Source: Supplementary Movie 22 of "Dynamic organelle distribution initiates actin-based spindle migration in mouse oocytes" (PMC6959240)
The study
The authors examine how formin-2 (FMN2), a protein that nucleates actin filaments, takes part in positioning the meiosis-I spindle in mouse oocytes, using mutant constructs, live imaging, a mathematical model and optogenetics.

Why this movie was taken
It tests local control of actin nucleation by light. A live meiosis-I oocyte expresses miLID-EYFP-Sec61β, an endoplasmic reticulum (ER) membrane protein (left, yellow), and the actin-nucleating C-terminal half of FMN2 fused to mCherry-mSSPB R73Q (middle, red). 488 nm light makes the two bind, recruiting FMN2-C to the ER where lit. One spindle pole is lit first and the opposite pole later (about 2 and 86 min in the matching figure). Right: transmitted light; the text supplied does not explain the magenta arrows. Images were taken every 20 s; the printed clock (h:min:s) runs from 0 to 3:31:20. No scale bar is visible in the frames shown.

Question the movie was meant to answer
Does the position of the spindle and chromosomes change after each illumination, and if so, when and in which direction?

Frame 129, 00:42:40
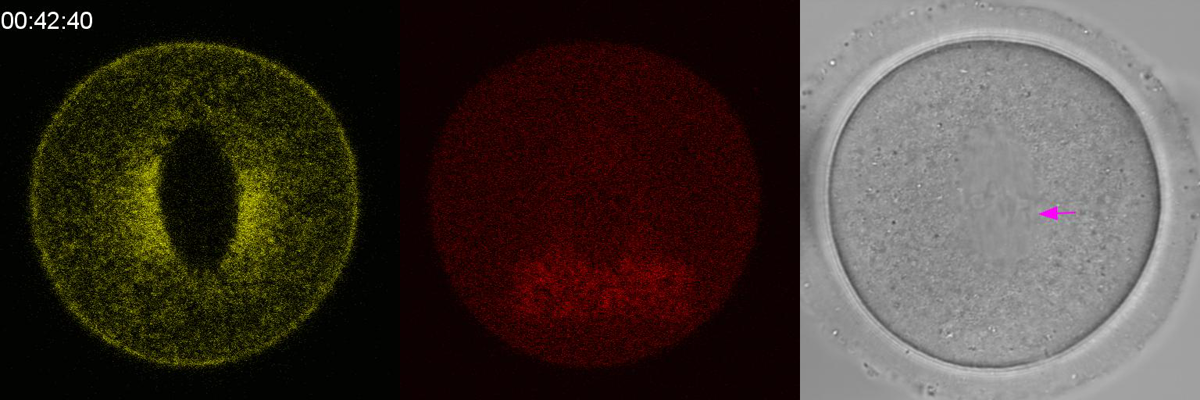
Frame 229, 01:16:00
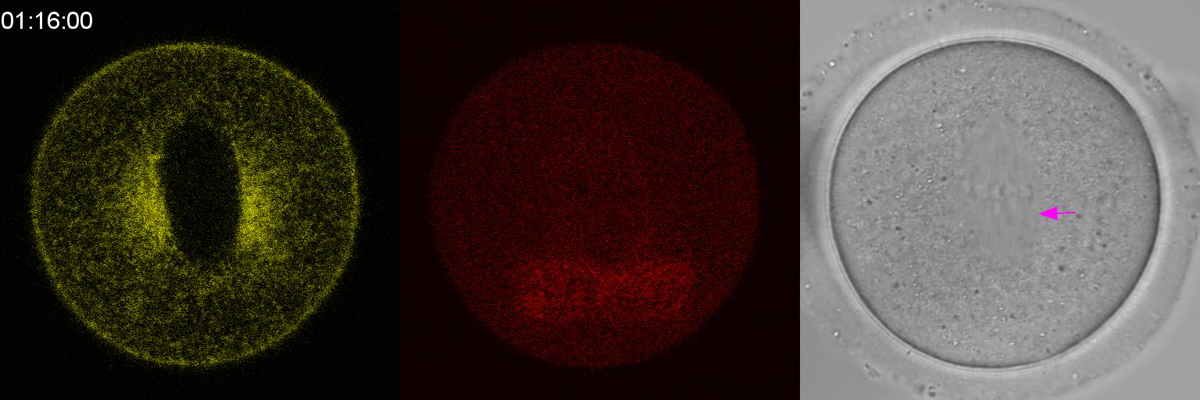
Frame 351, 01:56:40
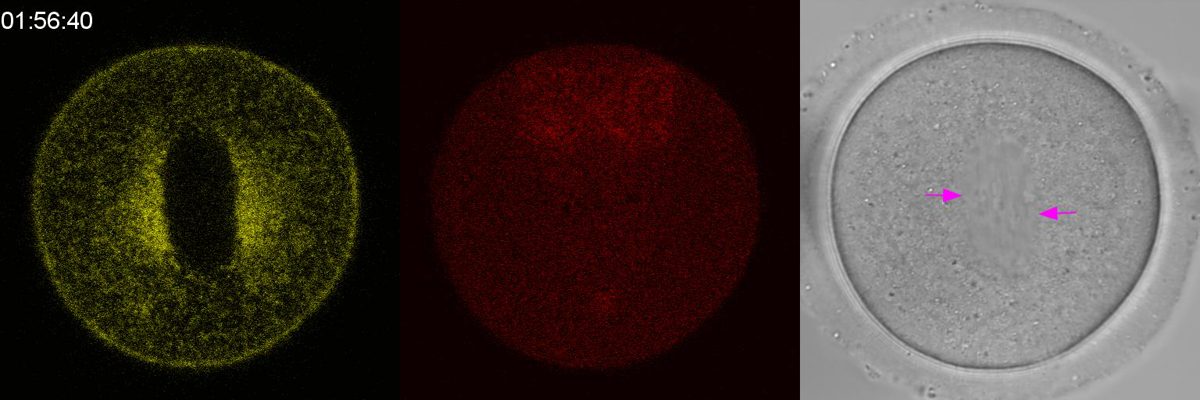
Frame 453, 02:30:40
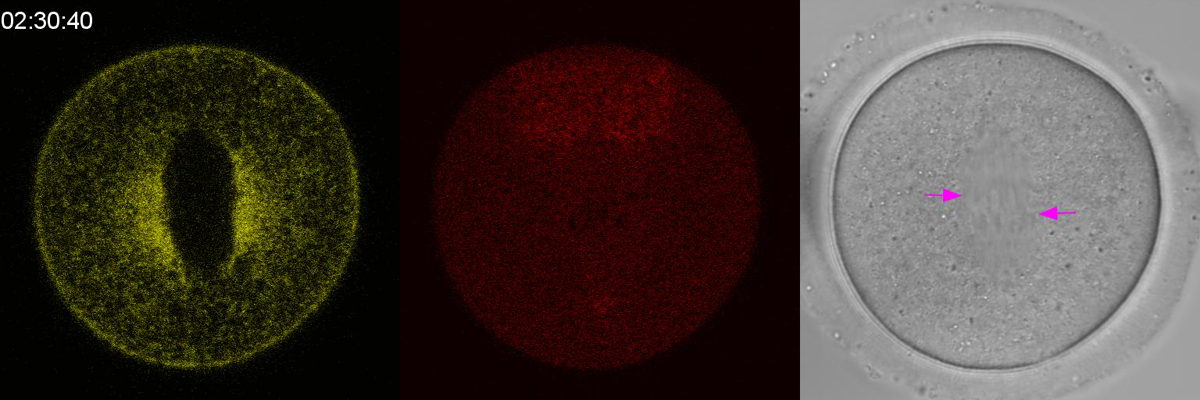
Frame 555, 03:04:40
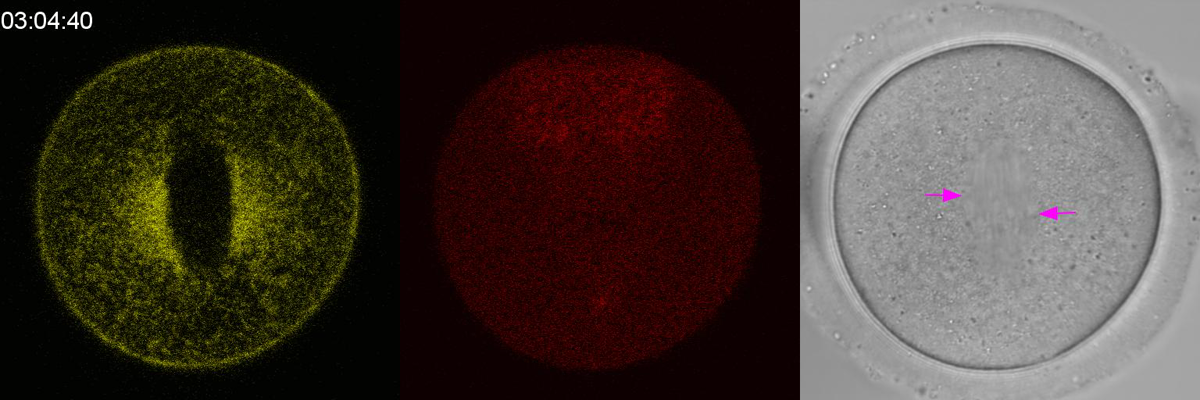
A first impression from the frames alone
The return starts sooner and initially runs faster than the first push, despite weaker FMN2-C recruitment. In the frames, the first displacement takes about ten minutes to become recognisable and needs more than an hour to reach nearly 8% of the cell's diameter. After the switch, the chromosomes are moving back by about 1:30, recover 4–5% by 1:56:40 and slow after about 1:49, although the new FMN2-C band is weaker. If force simply followed the amount of recruited nucleator, the second response should be slower. Inference: an early fast phase may be recoil, as the first network disassembles and lets the deformed cytoplasm relax, followed by a slower, actively pushed phase that takes the chromosomes past their start. Alternatively, an actin network already present across the cytoplasm could shorten the second lag.

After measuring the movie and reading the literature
Faster spindle return: within normal range, cause untested
In one mouse egg (1 of 1 with the light switched in the movies), the chromosomes moved back for about half an hour at roughly twice the average speed of their first push, a speed that chromosomes in all three comparison eggs also reached without any switch, and nothing measured singles out elastic recoil as the cause.

The first reader proposed that, once the light moved to the other spindle pole, the chromosomes returned sooner and faster than they had left, despite less nucleator, perhaps by recoil. The tests that could settle recoil, switching the light off without relighting, removing actin, or watching actin, are not in these movies. The cause is therefore untested. Only one oocyte with a switch is shown.

What is seen: in that oocyte all four markers return about 1.4 to 2 times faster over 84-109 min than they advanced on average, and the second band is about a quarter weaker. The first push itself had equally fast 25-min windows for three of four markers, though they were a minority for each; for the centre of the ER-free zone none were. Chromosomes in three of three comparison oocytes also reached such speeds, two of them with no recruited nucleator, although the tracks there are less certain. The ER-free zone reached it in none of the three.

The earlier start divides the markers. Chromosomes take 21 min to shift by 1% after the first light and 7.5 after the second, and the plate 18 and 15; both ER measures are slower the second time. The paper's chromosome curve also turns at once. The first minutes of each leg are compromised: chromosomes move against the ER edge early, and the recording was disturbed at the switch.

Evidence on recoil is mixed. For it, chromosomes turn as the first band decays and go fast in 84-92 min, and both chromosome tracks prefer a later slowing. Against it, the other three markers do not go backward until about 88-91 min and are fastest in 92-100 min, after the second band forms, and granules ahead of the lit pole show no burst beyond sideways drift. Chromosomes also accelerate again after 170 min. Ordinary, irregular active movement is the simplest account, but that is inference.

The source paper plots this very curve, including the steeper descent and the plateau (Fig. 5h), and says the spindle stopped and reversed in 5 of 7 oocytes. No supplement opened compares the legs. What remains new is a comparison of two slopes in one oocyte. The tracks of the other six switched oocytes would be the first test.

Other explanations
A. Recoil, then push (about 13%). For: chromosomes turn as band 1 decays, and two chromosome trackers favour a break. Against: 3 of 4 markers lag; granules above the spindle show no burst beyond lateral drift (84-92 min: -1.1 vs -1.6 to -1.9 px per 10 min) and drift faster late (-3.3, -4.7) (the PIV recovered a synthetic 1.5 px shift). Not excluded. 
B. Primed cytoplasm: residual actin or displaced mitochondria quicken the second push (about 12%). For: a faster ER-hole return, shorter chromosome lag. Against: ER markers lag longer; neither component is labelled. 
C. Measurement and definition effects as sole cause (about 15%): early chromosome congression while the ER edge rises, disturbance at the switch, 80-min average compared with a 25-min window.

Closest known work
Nearest, opened: PMC6959240 (source). Same oocyte and same curve (Fig. 5h). Left as new: only the numerical comparison of the two legs in 1 oocyte. PMC4725770 (opened, passages): F-actin centres pronuclei in the mouse zygote; no switched push; a search for recoil, relaxation and viscoelasticity returned only speed passages. PMC6168559 (abstract only): formin-driven spindle propulsion after Cdk1 inactivation, no reversal. PMC3128265 (abstract only): Spire and Fmn2 in spindle positioning. Searches for recoil and for optogenetic reversal found no other report.

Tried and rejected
DIC profile tracker locked onto the magenta arrows and the simple darkness centroid was jumpy; replaced by ridge tracking after registration. Movie 19 ER-hole segmentation leaked; repeated with a central mask. Movie 19 chromosomes were first read by eye, now tracked; that track jumps about 20 px near 28-34 min as the row spreads, so its 4.2 maximum is an upper estimate, but windows before the jump give 1.8-2.0. The Movie 20 ridge has low contrast and its ridge and ER hole disagree until about 80 min; Movie 21's ridge jumps near 110 min. No duplicate frames among decoded frames; every second frame decoded. Statement in my first draft that recoil was 'not supported' was too strong and is now 'cannot tell'.

